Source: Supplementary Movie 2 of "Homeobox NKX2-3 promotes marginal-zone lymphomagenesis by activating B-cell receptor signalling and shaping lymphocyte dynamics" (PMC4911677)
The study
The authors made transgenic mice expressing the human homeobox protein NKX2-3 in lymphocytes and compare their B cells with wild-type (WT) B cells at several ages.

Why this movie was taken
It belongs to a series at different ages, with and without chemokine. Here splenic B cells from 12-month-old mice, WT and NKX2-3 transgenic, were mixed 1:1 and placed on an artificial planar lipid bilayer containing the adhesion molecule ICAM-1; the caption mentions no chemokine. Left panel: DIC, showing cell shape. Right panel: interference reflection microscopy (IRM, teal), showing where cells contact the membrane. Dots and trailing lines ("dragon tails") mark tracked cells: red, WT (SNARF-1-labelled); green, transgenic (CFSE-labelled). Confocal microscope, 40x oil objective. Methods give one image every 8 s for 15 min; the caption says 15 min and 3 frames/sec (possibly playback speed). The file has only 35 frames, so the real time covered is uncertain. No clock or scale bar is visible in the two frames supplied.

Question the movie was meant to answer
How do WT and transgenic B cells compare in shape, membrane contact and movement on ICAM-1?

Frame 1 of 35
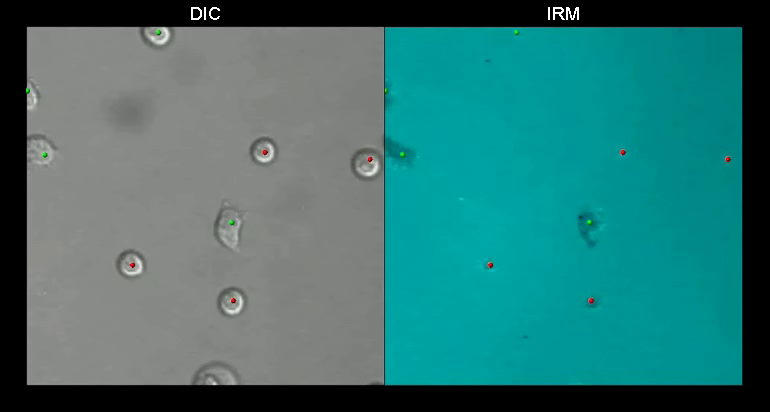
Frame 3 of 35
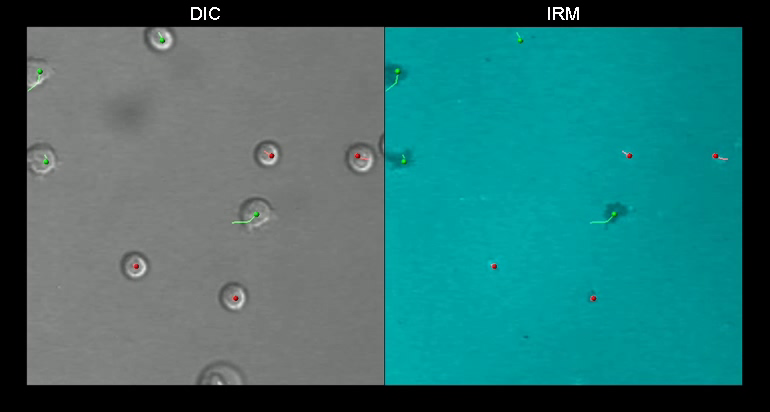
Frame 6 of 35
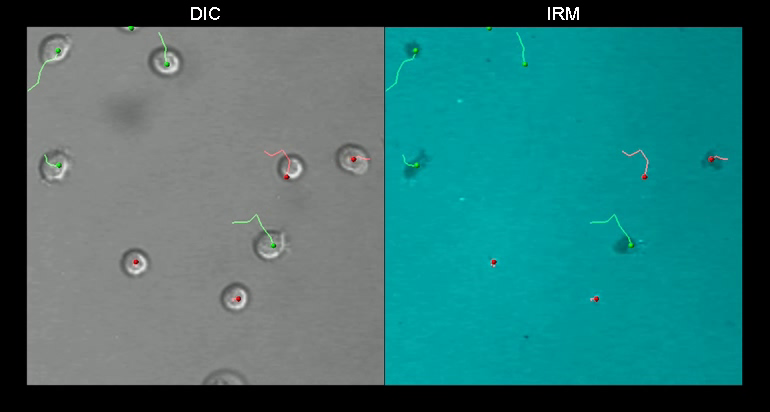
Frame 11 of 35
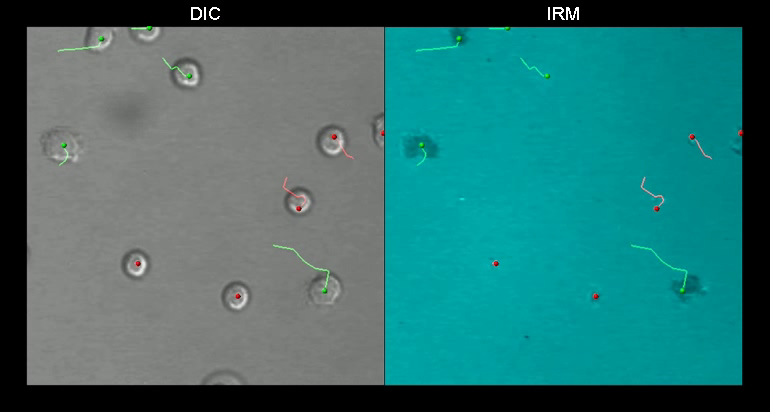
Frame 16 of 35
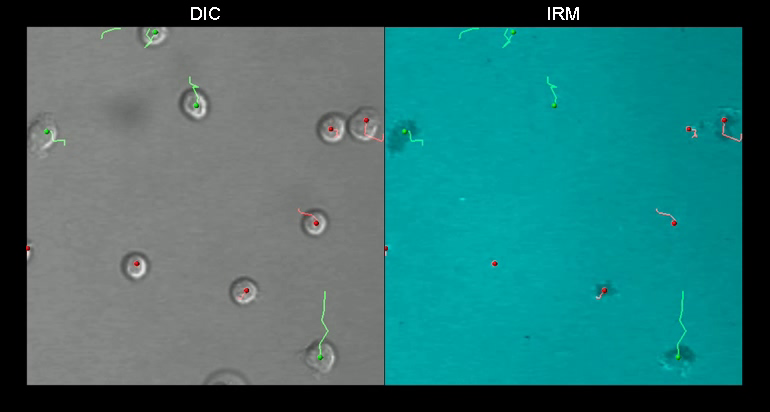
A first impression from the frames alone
A broadly attached B cell circles about twice in one rotational sense without letting go. Seen: the track keeps turning the same way through roughly two loops, each taking about 16 frames, with a radius of well under one cell diameter. A ragged dark footprint and ruffled margin persist throughout. Known: lymphocytes on uniform ICAM-1 usually turn irregularly, as the other long-tracked transgenic cell does here. Inference: one-sided actin protrusion, a chiral actin or centrosome bias, or an off-centre pinned adhesion acting as a pivot could each turn a cell that never resets its polarity by detaching. The background predicts more adhesion but says nothing about steady rotation. It is one cell, partly clipped by the field border around frames 16-19, which can distort its centroid.

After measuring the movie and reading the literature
One B cell crawls in circles while attached
One of 42 tracked mouse B cells crawled about two tight counter-clockwise loops without letting go of an artificial membrane, renewing its whole contact patch as it went; why it kept turning one way is untested, and a chance run of turns is not ruled out.

Untested first: nothing here shows why the cell turns, and it is one cell, 1 of 42 tracks of at least 20 frames in six movies.

The motion is real. The dot on this transgenic B cell turns a net 729 degrees counter-clockwise in 35 frames, and the footprint seen by interference reflection gives 753 degrees. A second segmentation gave 779, 371 and 731 at three thresholds; the low value misses about one turn. The border clips the cell at frames 17-21, but in unclipped frames 22-35 all twelve smoothed turns go the same way by dot and footprint. The first loop is rougher. Stationary neighbours exclude drift.

The cell never lets go: contact area stays at 363-714 pixels. Yet the contact renews. It shares 73% with the next frame, 4% eight frames later, and 46% at sixteen, when the cell has come round. No spot stays covered in more than 14-17 of 35 frames at any threshold, which rejects a pinned pivot. New contact forms ahead and to the left and old contact is lost behind; the other long transgenic crawler shows no consistent lateral bias. That describes steering. It does not identify the machinery.

Is it more than luck? Its raw mean turn stands out (t 3.7 against at most 1.9 in 41 others), but its raw one-sided runs do not. Family-wise p is 0.018-0.078 depending on the null, and random-turn models do not survive correction. I put a lasting bias in this cell at about 55% and chance at about 35%. Shared handedness is unsupported: 35 other motile tracks split 18 to 17. Nor does unbroken contact suffice. A transgenic cell attached throughout its 14 frames did not circle, nor did one attached in 80% of 35.

Published velocities and an assumed cell size suggest about 26 seconds per frame and seven minutes per loop.

The paper reports adhesion, polarisation and velocity; Figs 6 and 7 and Supplementary Fig. 6 plot no turning. Fig. 6c shows no raised ICAM-1 adhesion at 12 months. The nearest work opened is a model of keratocytes, which often switch to circular paths; strong adhesion makes keratocytes asymmetric, whereas microglia prefer zigzags. What remains new is one circling B cell on ICAM-1, not found in ten title-and-abstract searches. The missing test is signed turning in many spread B cells, scored against contact continuity.

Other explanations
1. Chance run of same-sign turns in an ordinary crawler, chosen because it looked striking: about 35%. FOR: 1 of 42; AR(1) p 0.0015, 0.009, 0.036, 0.11 for turn autocorrelation 0, 0.2, 0.4, 0.6, giving 0.065 or more after correction; family-wise sign-flip p up to 0.078. AGAINST: four of five block lengths give p below 0.05; turn autocorrelation is about 0.01 in other cells and -0.21 in this one after removing its mean.
2. Own deposited track, local adhesive gradient or other external cue: about 6%; cannot be tested here. Second loop overlaps the first; its centre is about 6 px away.
3. Pinned adhesion as pivot: about 1%; no pixel stays covered.
4. Bilayer defect at the loop centre: about 1%; inside 2.0 SD 1.7, outside -1.0 SD 3.0 grey levels, so slightly brighter but with no discrete spot. The DIC blur is roughly 70 px from the loop centre (inference from frames).
5. Tracking, clipping or drift: about 1%; unclipped frames 22-35 show it in both dot and IRM.
6. Shared B-cell handedness or an NKX2-3 effect: about 1%; 35 other motile tracks wind 18 positive / 17 negative, mean -38 deg, SD 238; 1 of 21 transgenic and 0 of 21 WT tracks circle, which cannot tell genotypes apart.

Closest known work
Nearest: PMC5705165 (opened, passages), a free-boundary model which states that fish keratocytes often change from straight to circular trajectories, and explains it by myosin asymmetry at the rear. Same: steady circling by a crawling cell without external cue. Left as new: a single B cell doing so on ICAM-1, with complete contact renewal by IRM.
PMC3086868 (opened, passages): high adhesion makes keratocytes left-right asymmetric, with protrusion waves of 100-400 s; no circling in the passages read.
PMC5736583 (opened, passages): Dictyostelium population clockwise bias, about 0.8 deg/min; here about 50 deg/min in one cell, counter-clockwise, if 25.7 s/frame.
PMC3110194 (opened, passages): microglia and amoebae favour alternating turns, the opposite of this cell.
PMC9563996 (opened, passages): amoeboid/fan-shaped switching; no circling in the passages read.
Ten searches of titles and abstracts returned no lymphocyte circling on ICAM-1; that does not show it is absent from full texts.

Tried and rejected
DIC segmentation failed (area about 6,000 px, merged with background; its centroid gave +258 deg) and was discarded.
Step-order shuffle of summed heading change: p 0.23, against; shuffled steps inflate this null with large random turns.
Swept-area permutation: p below 1/4000, but several other tracks also give p of 0.003 or less, and other4R1 has a larger normalised area (0.72 against 0.39) with only -65 deg net smoothed turning. The test picks out curved paths, not circling, so I do not rely on it.
Mean-turn t of 8.2 on smoothed turns is inflated because smoothing correlates neighbouring turns; the raw value is 3.7.
Keratocyte-like broad front: not supported; spread along motion 7.4, across 7.2 px, wider across in 13 of 27 frames.
Inward offset of the dot: none (-0.5, SE 0.34 px).
G0 as a control for footprint overlap is limited: it moves 15 px per frame and its overlap falls to 0.27 at lag 1.
Frame differences show no repeated frame (minimum 2.3).

